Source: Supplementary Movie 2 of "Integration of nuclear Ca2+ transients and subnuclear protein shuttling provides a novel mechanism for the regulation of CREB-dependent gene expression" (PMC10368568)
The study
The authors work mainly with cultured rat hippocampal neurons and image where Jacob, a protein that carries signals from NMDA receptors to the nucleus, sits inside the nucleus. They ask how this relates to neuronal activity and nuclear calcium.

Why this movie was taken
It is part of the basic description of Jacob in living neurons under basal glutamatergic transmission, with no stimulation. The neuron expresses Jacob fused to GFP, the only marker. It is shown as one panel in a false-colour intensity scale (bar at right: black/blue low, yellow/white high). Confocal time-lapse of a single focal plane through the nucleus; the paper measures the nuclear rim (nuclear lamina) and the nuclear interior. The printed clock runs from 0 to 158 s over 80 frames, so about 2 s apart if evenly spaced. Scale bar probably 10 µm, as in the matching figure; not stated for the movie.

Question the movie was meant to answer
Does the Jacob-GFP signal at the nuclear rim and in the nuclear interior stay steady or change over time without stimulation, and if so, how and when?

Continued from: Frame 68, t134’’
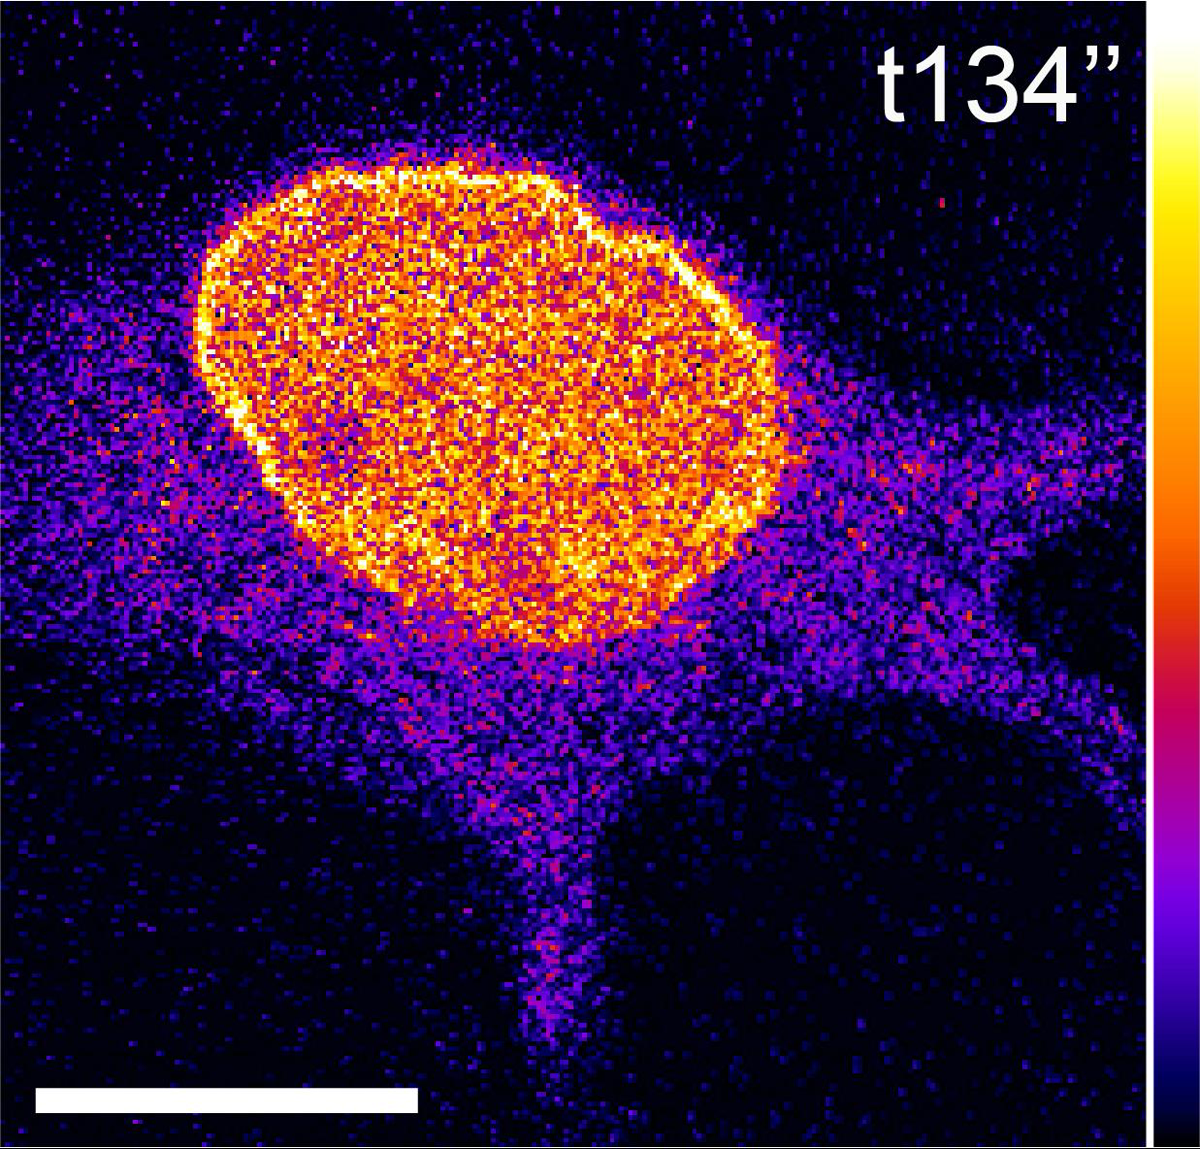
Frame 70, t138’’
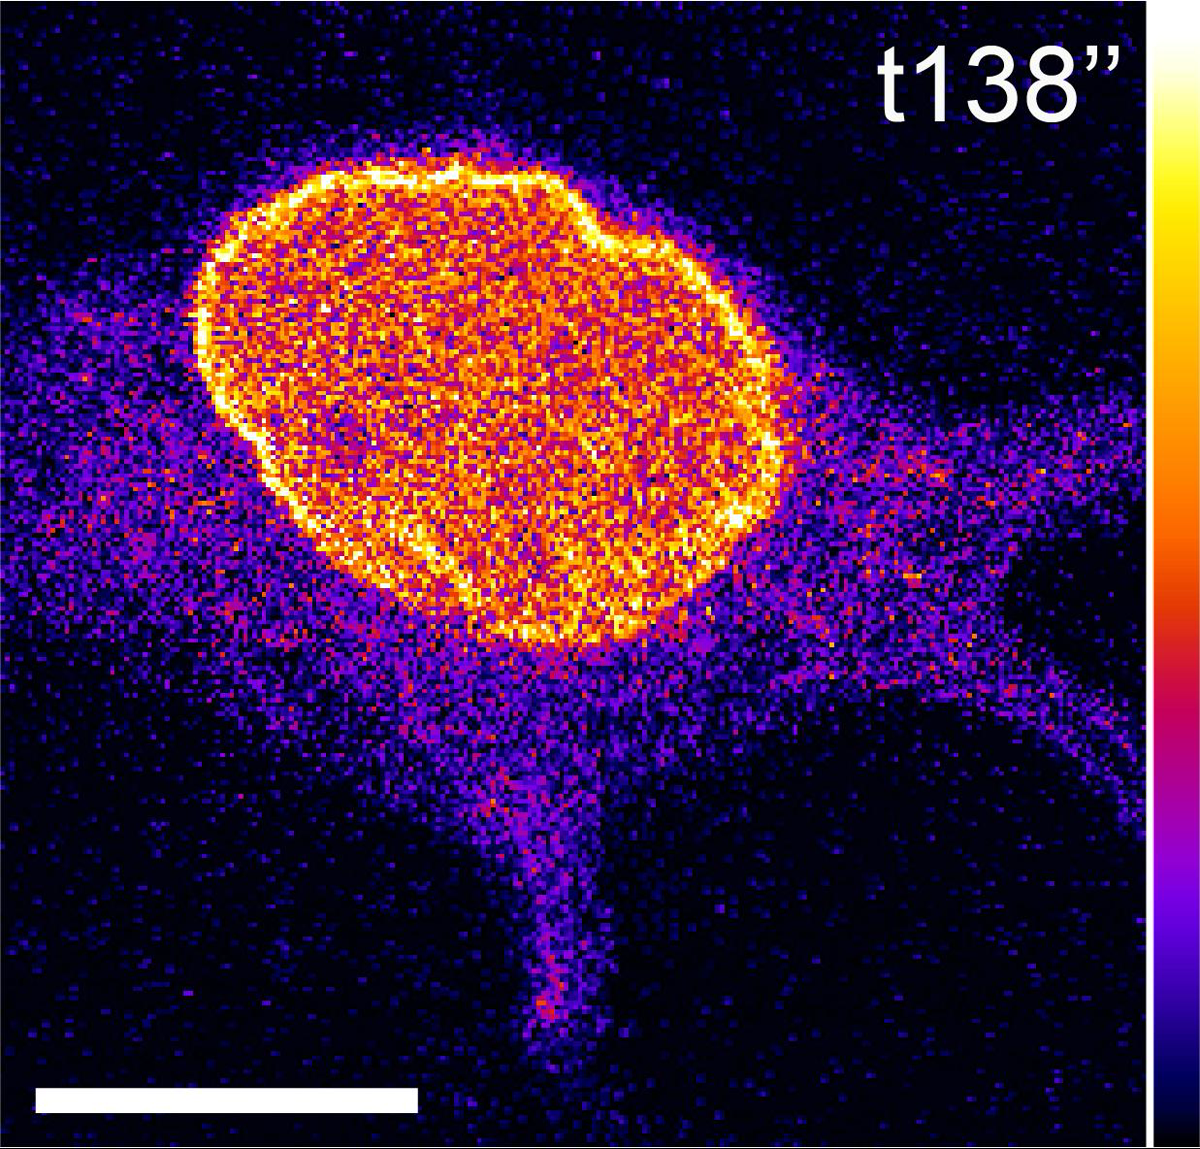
Jacob continues to rebind the lamina, bringing the seventh cycle close to its bound resting state about 6 s after the release was seen at 132 s. By 136 s the rim is already nearly continuous and close to full strength; by 138 s it holds there while the nucleoplasm dims a little more and the presumed nucleolus fades to a faint patch. Nearly all of the rebinding falls in the first 4 s and only a small gain follows, the same fast start and slower tail as in earlier cycles. A trigger that ends quickly but leaves a decaying signal, probably nuclear calcium, would fit, though it is not measured.

The lower fold, diffuse at 134 s, is redrawn by 136 s and remains visible at 138 s. It also returned late in the sixth cycle. A slanted envelope gives bound Jacob less contrast there, so its late appearance need not mean slower local binding. The somatic pool stays roughly level, again favouring exchange within the nucleus.

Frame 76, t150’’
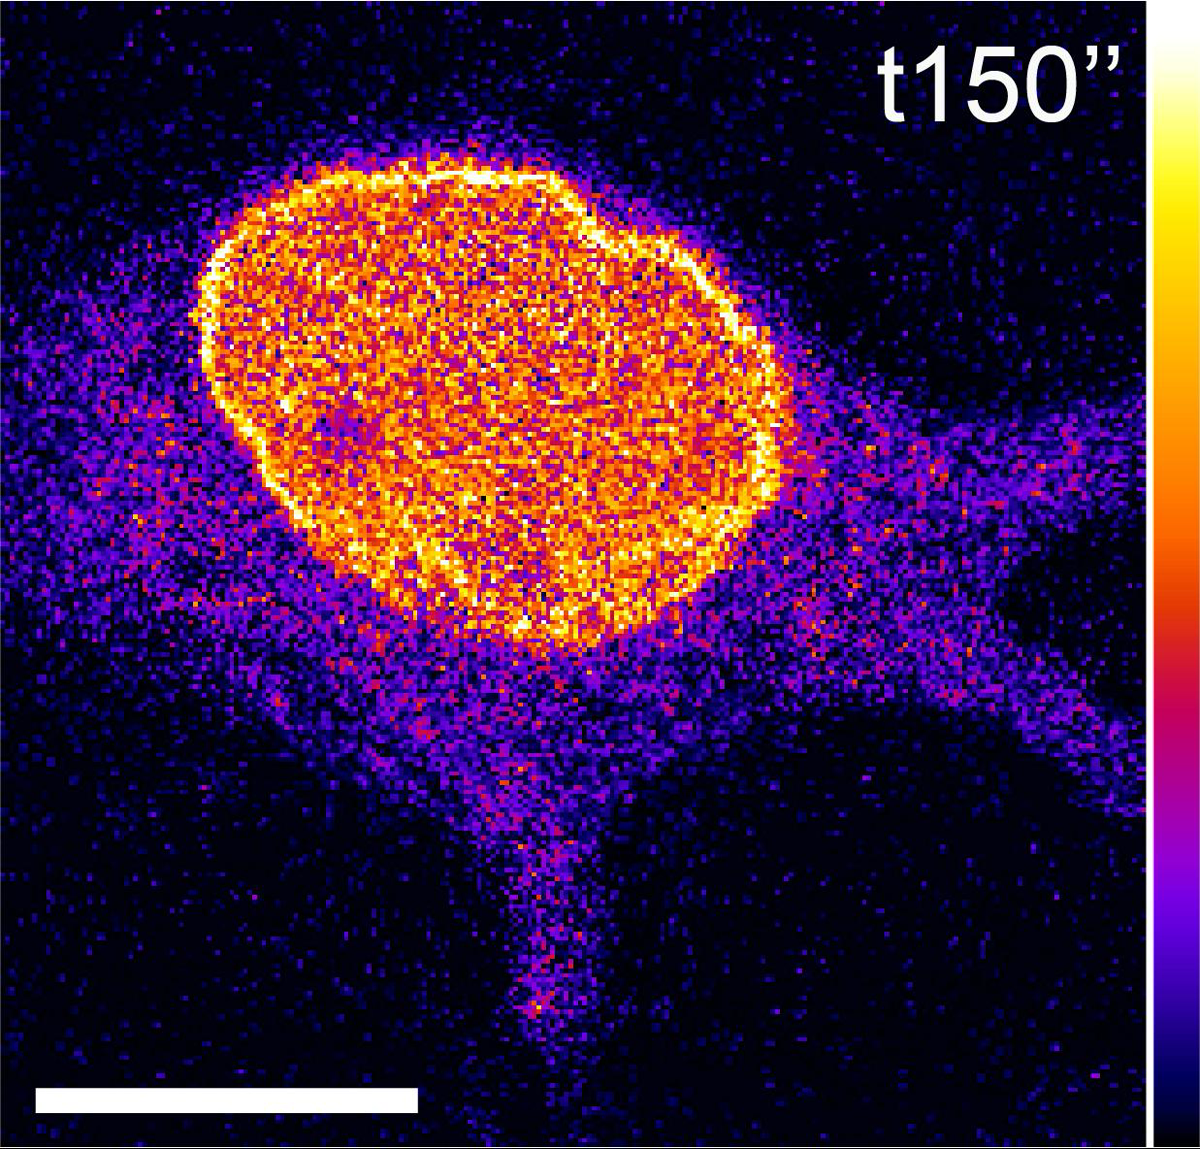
Jacob goes through an eighth release and return, then may begin a ninth, weaker one. The seventh recovery was still finishing at 138 s: by 140 s the nucleoplasm is dimmer and the rim strong, so rebinding took nearer 8 s. At 142 s, about 10 s after the seventh release, most rim enrichment is lost and Jacob surrounds the presumed nucleolus, though traces remain along the upper envelope. This is the shallowest of the eight large excursions, either an incomplete release or one caught at the start of rebinding.

By 144 s Jacob again lines most of the envelope, and through 148 s the rim strengthens as the nucleoplasm dims. At 150 s the trend reverses: the rim thins, the fold weakens and the interior brightens, resembling the dips at 96, 108 and 112 s. A weak trigger, a release missed between frames or a slight focus shift could explain this.

Closely spaced releases after a long stretch without a full one fit clustered spontaneous bursts, probably acting through nuclear calcium, neither recorded here. The somatic pool stays roughly level.

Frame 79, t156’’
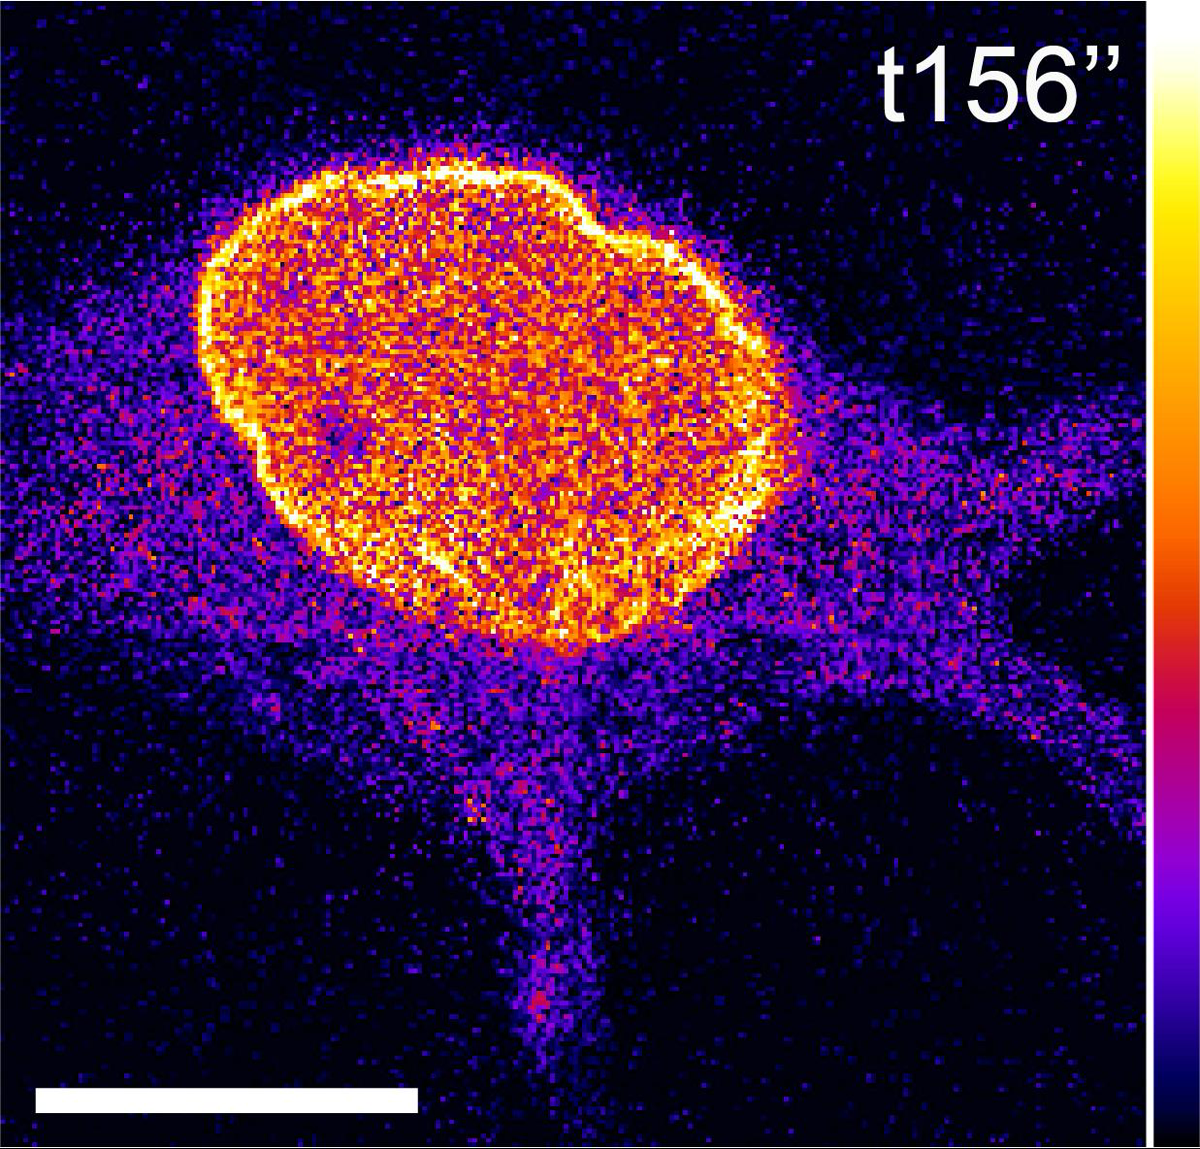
Jacob moves back onto the lamina, so the dip at 150 s was brief and reversible, like the one at 96 s. By 152 s the rim is thicker and the nucleoplasm dimmer, and through 156 s the interior dims a little more while the rim stays strong and nearly continuous. The fast start and slower tail match recovery after the full releases, which makes a real partial ninth release more likely than a focus shift, though the lower fold still changes slightly from frame to frame. A full release hidden between frames would have had to rebind faster than most seen here, so a weak trigger, perhaps a small nuclear calcium rise that was not measured, fits somewhat better.

The presumed nucleolus loses contrast, and the somatic pool stays roughly level. Without added stimulation, Jacob has made eight clear, irregularly spaced excursions from the lamina, and each time it has returned.

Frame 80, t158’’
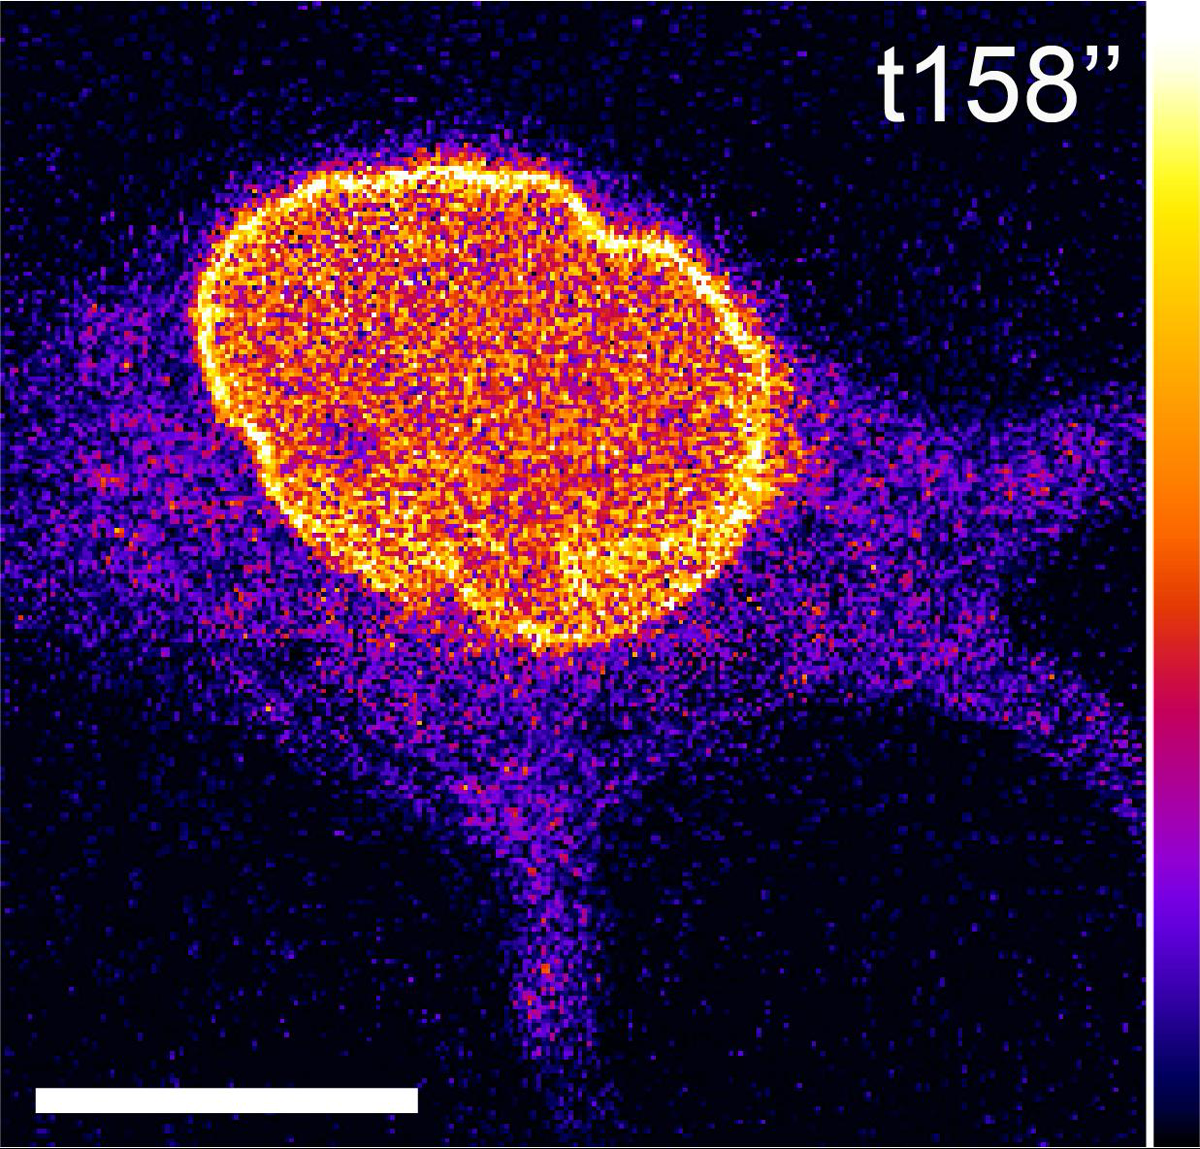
Jacob stays bound to the lamina as the movie ends, with no new release between 156 and 158 s. The rim remains bright and nearly continuous, and the nucleoplasm holds about the same level, so the return after the 150 s dip has settled into the usual balance of bound and free pools.

The changes are local: the rim on the flank facing the dendrites sharpens, with a weaker band of Jacob just outside it, and the lower fold becomes a notch much like the one at 68 s. A slightly different focal level or small envelope movement explains this better than new binding, because the nucleoplasm shows no matching loss.

The weak somatic pool is also level. Jacob's nuclear distribution is therefore not static without added stimulation: long lamina-bound phases are broken by brief, irregular releases. Spontaneous bursts acting through nuclear calcium remain the probable trigger, but this movie cannot test that.

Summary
Jacob-GFP in this hippocampal neuron switches between two pools in the nucleus: one bound at the nuclear lamina and one free in the nucleoplasm. The bound state dominates, with a nearly continuous rim about 1.5 times as bright as the interior at 0, 74 and 158 s, although the nucleoplasm always keeps substantial Jacob. Eight times, Jacob left most or all of the rim within one 2 s sampling interval and the interior brightened by 17 to 28%. These releases were seen at 6, 20, 28, 52, 64, 88, 132 and 142 s, with weaker, probably partial ones (5 to 7%) at 96, 108, 112 and 150 s. Rebinding usually began within 2 s, though the 52 s release lasted through 54 s and the 88 s release had barely started to reverse at 90 s, and it finished over about 4 to 8 s. The weak somatic and dendritic pools stayed level, so exchange within the nucleus explains the swings better than import or export. Total nuclear signal in the section rose by about 8% in full releases, probably because Jacob freed from the envelope above and below spread into the plane. The irregular timing is compatible with spontaneous network bursts, probably acting through nuclear calcium, but neither was recorded. In a companion recording of a stimulated neuron, nuclear Fluo-4 rose within 2 s, Jacob left the rim within about 4 s, and the rim returned only as Fluo-4 fell, which supports calcium as the link. Repeated focus shifts are less likely, because the upper outline held, somatic signal did not change and recovery was graded.

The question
Jacob-GFP does not stay steady without stimulation. Rim and interior change in opposite directions, in brief, reversible and irregular episodes separated by bound phases lasting from a few seconds to more than 15 s. The pairs 4/6, 26/28, 50/52, 86/88 and 130/132 s show abrupt loss from the rim with a brighter interior; 6 to 12, 88 to 94 and 132 to 138 s show the return. The longest stretch without full release runs from 92 to 130 s, but it contains possible partial releases at 96, 108 and 112 s. The movie answers clearly whether and when the signal changes in this cell, at 2 s resolution. It answers how only partly: one plane and one marker cannot identify the trigger or fully exclude focus effects.

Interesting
Release may be graded. The dips at 96, 108, 112 and 150 s were about a quarter the size of full releases, and the 52 to 54 s release was prolonged, so lamina binding may read out the size and duration of a signal. Confidence is moderate to low, because sampling could hide full releases. Imaging a nuclear calcium indicator and Jacob together at 10 frames per second or faster, with graded stimulation, would test it.

The envelope's upper indentation looks slightly deeper from about 36 s on than in the first 20 s, by roughly 0.1 µm. In other work, NMDA receptor-gated calcium induces nuclear infolding in hippocampal neurons (PMC3403568), so ongoing activity might reshape this nucleus. Confidence is low, because the change is near the measurement noise and focal drift could do the same. Z-stacks with a lamin or envelope marker, with and without TTX, would separate these.

A dim patch, sharpest at 6, 28 and 132 s, stays at the same level even when Jacob fills the nucleoplasm around it, so released Jacob probably does not enter the nucleolus freely. Exclusion is fairly certain; the nucleolar identity is probable. Co-labelling fibrillarin or nucleophosmin, with free GFP as a control, would test it.

